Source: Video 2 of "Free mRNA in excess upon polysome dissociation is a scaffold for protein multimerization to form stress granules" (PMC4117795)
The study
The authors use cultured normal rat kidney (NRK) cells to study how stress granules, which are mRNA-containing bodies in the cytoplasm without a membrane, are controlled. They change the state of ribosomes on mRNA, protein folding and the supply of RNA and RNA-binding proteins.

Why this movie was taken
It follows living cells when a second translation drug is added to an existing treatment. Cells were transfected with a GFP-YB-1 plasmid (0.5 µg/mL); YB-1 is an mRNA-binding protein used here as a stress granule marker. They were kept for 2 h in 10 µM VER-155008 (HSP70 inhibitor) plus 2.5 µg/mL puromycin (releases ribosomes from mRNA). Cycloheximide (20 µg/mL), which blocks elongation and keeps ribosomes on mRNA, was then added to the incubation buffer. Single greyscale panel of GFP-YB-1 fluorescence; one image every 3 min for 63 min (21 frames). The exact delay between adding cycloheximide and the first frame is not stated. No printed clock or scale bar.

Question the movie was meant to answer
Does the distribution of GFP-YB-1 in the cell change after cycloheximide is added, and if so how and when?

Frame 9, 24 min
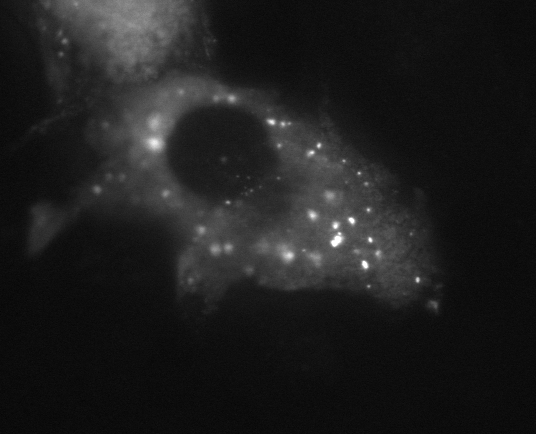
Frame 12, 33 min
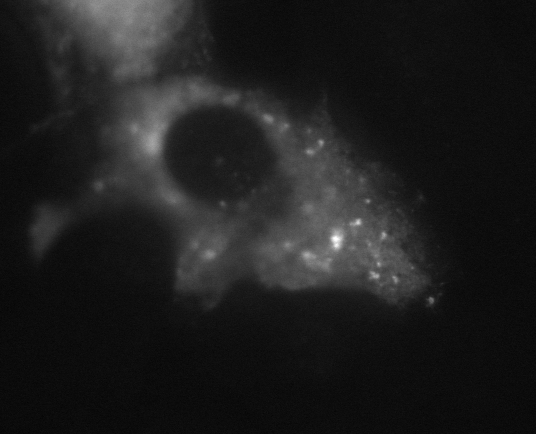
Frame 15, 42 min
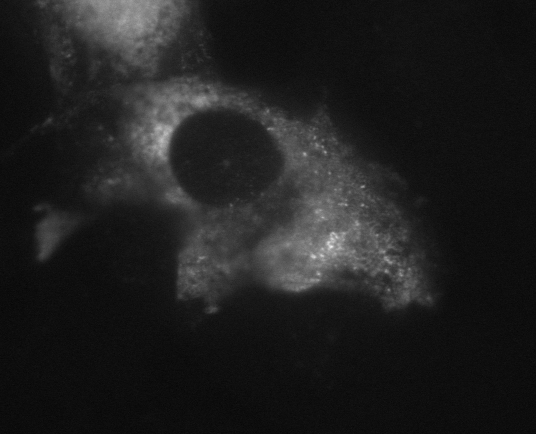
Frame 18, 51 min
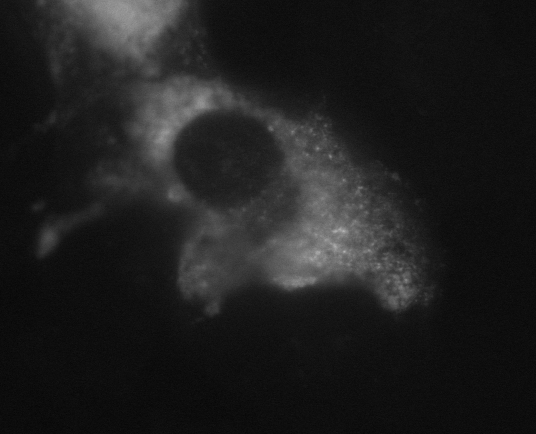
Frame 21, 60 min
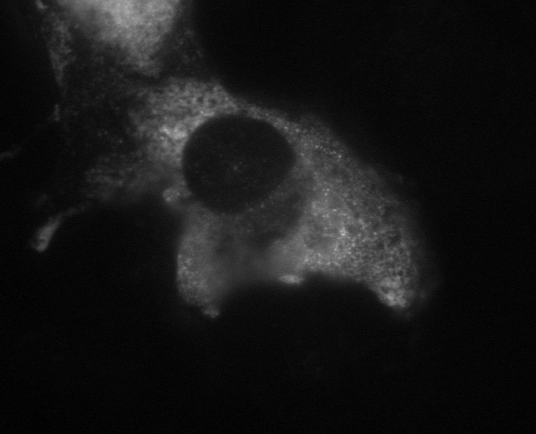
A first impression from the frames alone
Large granules break into groups of small dots instead of shrinking evenly. Seen: granules that are compact up to about 30 min become ragged or multi-dot bodies from 33 min. By 42 min, in a sharper image, the joined body is a patch of dots, and that patch fades by 45 to 51 min. A droplet that only loses material at its surface should shrink and stay round. Inference: YB-1 mRNPs may be held as small subunits joined by weaker bridges, and ribosome retention cuts the bridges first. The pieces could be denser cores, small mRNP clusters, or the original granules that merged earlier. Fragmentation is known for stress granules recovering from arsenite, so the newer point would be that it also occurs when cycloheximide opposes puromycin with HSP70 inhibited.

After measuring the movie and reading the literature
Stress granules may break into dots while dissolving
As cycloheximide dissolves stress granules in one cell, 6 of 18 tracked granule sites show several dots at 36 minutes, but fine dots appear all over the cytoplasm at the same time and the counts cannot show that the dots are pieces of the granules.

The test this finding most needs did not support it. If granules break up, a granule's site should hold more dots than an intact granule lying in the same cytoplasm. Of 20 granules single at 27 min, sites with two or more dots numbered 1/20 at 30 min, 6/18 at 36 min and 8/18 at 42 min. Intact granules pasted nearby gave 29% and 43% at the last two times, and no frame reached significance (an earlier version agreed). The null is permissive, since it gives about 20% even before any change, so this is a failure to prove breakup, not proof of its absence. Synthetic breakups were detected in at least 95%.

What is well supported is simpler. Cycloheximide keeps ribosomes on mRNA. During the movie the granules lose YB-1 steadily: granule mass falls about 44% by 27 min while total cell fluorescence falls only about 5%. Label moves into the cytoplasm. From 36 min fine YB-1 dots appear throughout the cell. Frames 11 and 12 are blurred and 15 and 16 sharp, but earlier frames of similar sharpness have about half as many dots or fewer, so refocusing is not the whole cause.

Breakup remains credible for some granules. At 33 min the tip granule is lobed, at 36 min a nuclear-edge granule is a trio of dots, and at 42 min the joined body is a patch. Bright dots are clustered in frames 14-17, without multiple-test correction and not in frames 12-13. Against it, 12/18 sites are still single at 36 min, one left-lobe granule simply dims, and dot counts at sites equal one object plus background mottle. The joined body was saturated until late and had formed by contact, so it may only have come unstuck. I put real breakup of at least some granules at about 50%. The proposed weak bridges between mRNP subunits are untested: one cell, one plane, one label, 3 min steps.

The source paper uses the movie for dissolution. Its Fig 2B and Fig S3A show loss of granules in fixed cells, without breakup. Video 1 shows assembly only, with fine dots preceding large granules.

Wheeler and colleagues reported large granules breaking into smaller foci during recovery from arsenite, and proposed loss of RNA to translation as the cause. If breakup is real here, only the setting is new: cycloheximide over puromycin with HSP70 inhibited. Without an arm lacking VER-155008, nothing can be said about HSP70.

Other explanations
1. Granules shrink in place and unrelated cytoplasmic dots overlap them. For: explains the dot counts at sites and the mottle persists to frame 21. Against: dot groups seen in frame 13 while mottle is still weak; clustering in frames 14-17. About 40%; can coexist with breakup.
2. Focus shift or cell flattening unveils structure always present. For: focus recovers from frame 12 to 15. Against: similarly focused earlier frames lack the dots. About 10% as the main account.
3. Saturation hid substructure. For: the joined body is clipped until frames 11-12. Against: nuclear-edge granules peak at 168 in frame 11, unclipped and single. Possible for the joined body.
4. Un-merging of granules that had only touched. For: the joined body forms by contact in frames 9-11. Against: other granules single at frame 10 are multi-dot at frame 13. Possible for the joined body.
5. Bleaching: rejected, whole-cell signal changes about 4% in frames 1-18.

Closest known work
PMC5014549 (Wheeler et al., eLife 2016; opened): live GFP-G3BP1 granules in U-2 OS cells recovering from arsenite disassemble in a narrow time window; large granules first break into smaller foci, which then clear; loss of RNA to translation is the proposed cause. Same: the order of events and the idea. Differs: arsenite washout, G3BP1, no HSP70 inhibitor, 20 s confocal, against cycloheximide over puromycin plus VER-155008, YB-1, 3 min. Left as new: only this setting, and only if the breakup is real.
PMC4117795 (source, opened): dissolution only.
PMC8464072 (opened in part): YB-1 aids granule disassembly; area measures.
PMC10824102 (opened in part): G3BP inhibitors dissolve granules fast; area measures.
PMC5470046 (opened in part): chaperones promote disassembly; no breakup in passages returned.
PMC4536325 (abstract only): yeast Hsp70/Hsp40 defects reduce granule clearance.

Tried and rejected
A check printed nothing and was rerun as a check. Peaks per detected granule, dot counts at tracked versus random sites, patch radius, and two pasted-granule tests did not show site-specific breakup. The first pasted-granule null was too permissive (45% where real sites gave 5/28 in frame 10), so it was rebuilt with single compact donors and nearby sites; it remained permissive. Some tracks in a check converge; checks remove converged ones. Focus alone and bleaching were rejected as sufficient. Searches found no report of cycloheximide-driven breakup with HSP70 inhibited in the titles and openings returned.

